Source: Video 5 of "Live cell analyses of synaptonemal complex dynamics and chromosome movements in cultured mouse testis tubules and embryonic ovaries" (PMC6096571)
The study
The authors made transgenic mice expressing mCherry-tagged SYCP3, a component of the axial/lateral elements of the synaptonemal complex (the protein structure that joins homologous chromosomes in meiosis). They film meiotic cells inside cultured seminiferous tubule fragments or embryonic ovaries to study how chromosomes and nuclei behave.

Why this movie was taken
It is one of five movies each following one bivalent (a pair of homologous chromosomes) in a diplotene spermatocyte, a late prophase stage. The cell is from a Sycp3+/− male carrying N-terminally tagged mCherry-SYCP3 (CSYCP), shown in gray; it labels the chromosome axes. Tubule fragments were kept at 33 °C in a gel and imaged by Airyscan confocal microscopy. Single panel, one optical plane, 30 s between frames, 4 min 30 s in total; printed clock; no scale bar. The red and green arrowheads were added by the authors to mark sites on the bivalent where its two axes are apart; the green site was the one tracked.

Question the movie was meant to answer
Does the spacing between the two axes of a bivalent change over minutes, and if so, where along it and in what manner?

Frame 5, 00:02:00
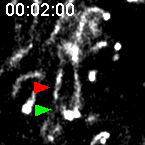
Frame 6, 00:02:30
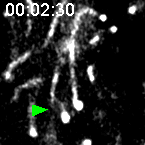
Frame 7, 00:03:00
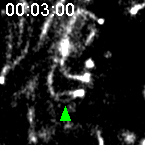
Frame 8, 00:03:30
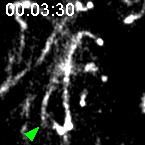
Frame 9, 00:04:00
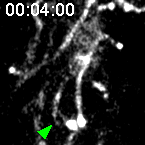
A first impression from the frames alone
Two chromosome ends swing together through a large angle in 30 s and return in the next 30 s. Seen: from 2:30 to 3:00 both arms bend sharply toward neighbouring bright ends, the swellings keeping their spacing, while the dense SYCP3 mass barely moves. By 3:30 both arms are nearly straight and the swellings touch. Known: telomere movement slows and telomeric SUN1 falls in diplotene. Inference: the two ends share a temporary pull or a moving patch of envelope, followed by release and elastic recoil. This exceeds in-plane nuclear drift, but tilt could exaggerate it.

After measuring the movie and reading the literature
Two chromosome ends swing aside and return together
In one late-prophase mouse sperm precursor, the neighbouring ends of two chromosome strands moved about 2.3 micrometres sideways together within 30 seconds and were back a frame later, but a single optical slice every 30 seconds cannot show whether they were pulled or part of the nucleus briefly tilted.

Late-prophase chromosomes in the mouse testis are expected to be calming down: telomeres slow and lose SUN1, the protein that links them to the cell's motors. The first reader saw two neighbouring strand ends swing sideways between 2:30 and 3:00 and return by 3:30.

What cannot be tested comes first. There is one bent frame, one optical plane and no marker for envelope, microtubules or depth. A pull, a moving envelope patch, release and recoil are therefore untested.

The swing itself is there, once, in one nucleus. Both ends moved about 2.3 µm by nearly the same vector while the dense SYCP3 mass moved 6 pixels. Relative to the mass they travelled at 78-82 nm/s, against 6-34 nm/s in the other measurable intervals except the return. The right arm's last part turned from 13 to 81 degrees. Both ends then regained their offset to within about 9 pixels. About half the raw return was shared motion, because the mass also moved 22 pixels.

Several measurements narrow the claim. In Video 6 one bivalent end moved about 2 µm in 30 s relative to the other end in 2 of 9 intervals, so the size is not exceptional. None of the four other diplotene movies shows a clear paired swing and return. The right arm's in-plane length fell 18% and recovered, which suggests tilt, although the left arm's hardly changed (80 to 77 pixels). A rigid in-plane rotation fails in every leave-one-out fit. A shear does not: with one landmark dropped, only 1.0-1.3 µm is unexplained.

A tissue jolt is unlikely for the outward step, since Videos 6-8 shift 1-5 pixels at that clock time. This assumes one recording, supported by overviews of the same field and by pixel matches between Videos 7 and 8 in 4 of 10 frames, but inferred for Videos 5 and 6.

The best account is a local joint movement within normal mobility, with tilt or shear a serious rival. Net speed, 75 nm/s, does not exceed the published diplotene mean of 83 nm/s, and paired heterochromatin-associated ends are known to move in parallel. Recoil after telomere movement is documented in yeast.

The paper does not describe the event. Fig. 7a prints only T0 and T8, and Fig. 5 shows rotation of earlier stages. Fig. 7f places bivalent a's greatest desynapsis length at the bent frame; whether posture affected it is inference. What remains new is a single example of a known kind of movement, cause undetermined.

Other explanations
1. Tilt, roll or shear of part of the nucleus, or plane change, as main cause (about 35%). For: right-arm in-plane length falls 18% and recovers; left-hand chromosomes fade in frame 7; the affine residual falls to 1.0-1.3 µm when one landmark is dropped; the same nucleus looks very different in other overview planes (by eye); spermatocyte nuclei wiggle, with cumulative angles of tens of degrees in Fig. 5c (plotted for pachytene). Against: left-arm length almost constant; rigid fit leaves at least 2.0 µm in every leave-one-out; none of the T0 overview planes shows a bent arrangement.
2. Tissue contraction or image registration (about 5% for the outward step, a real contributor to the return). For: tubule contractions reported; at 3:00-3:30 the main movie shifts 24-29 px, Video 6 (15,10), Video 7 (1,9); Video 6 has a blank right margin at 3:30. Against: shifts of only 1-5 px in Videos 6-8 at the outward step, assuming a shared clock.
3. Identity swap (about 5%). Against: left arm continuous to its end; authors kept their arrowhead on it.
4. Shared pull or moving envelope patch followed by elastic recoil, the reader's reading (about 10%, a subset of the best explanation). For: recoil is documented in yeast. Against: no force, envelope or relaxation data; telomeric SUN1 is reduced in diplotene.

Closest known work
PMC4263375 (Shibuya 2014, passages opened), nearest: mouse diplotene spermatocytes; telomeres at 0.083 µm/s, reduced telomeric SUN1, heterochromatin-associated end pairs moving in parallel less than 1 µm apart, and actin-dependent oscillation of nuclear shape. Same: stage, species, coordinated ends, comparable speed. Left as new: one example of a pair swinging about 2.3 µm with arm bending and returning, not described in the passages read.
PMC8656277 (Nozaki 2021, passages opened): yeast telomere pull, recoil, envelope deformation and passive co-movement of neighbours. Differs: yeast, actin-driven, 3D, seconds scale.
PMC6096571 (source, opened): general wiggling and SC movement.
PMC6823320 (abstract only): homologous pericentromeric heterochromatin stays associated in mouse spermatocytes.
Others seen in searches only.

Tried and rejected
Tissue-wide jolt at 2:30-3:00: unlikely from Videos 6-8, assuming a shared clock. Rigid in-plane rotation: fails in every leave-one-out. Affine shear: not excluded. Duplicate frame: rejected. First left-arm trace jumped strands; redone with waypoints. Claim that the amplitude is exceptional: dropped after Video 6. Pixel matching of the main movie to Videos 6-9 found no overlap, so the shared field rests on overview panels compared by eye.

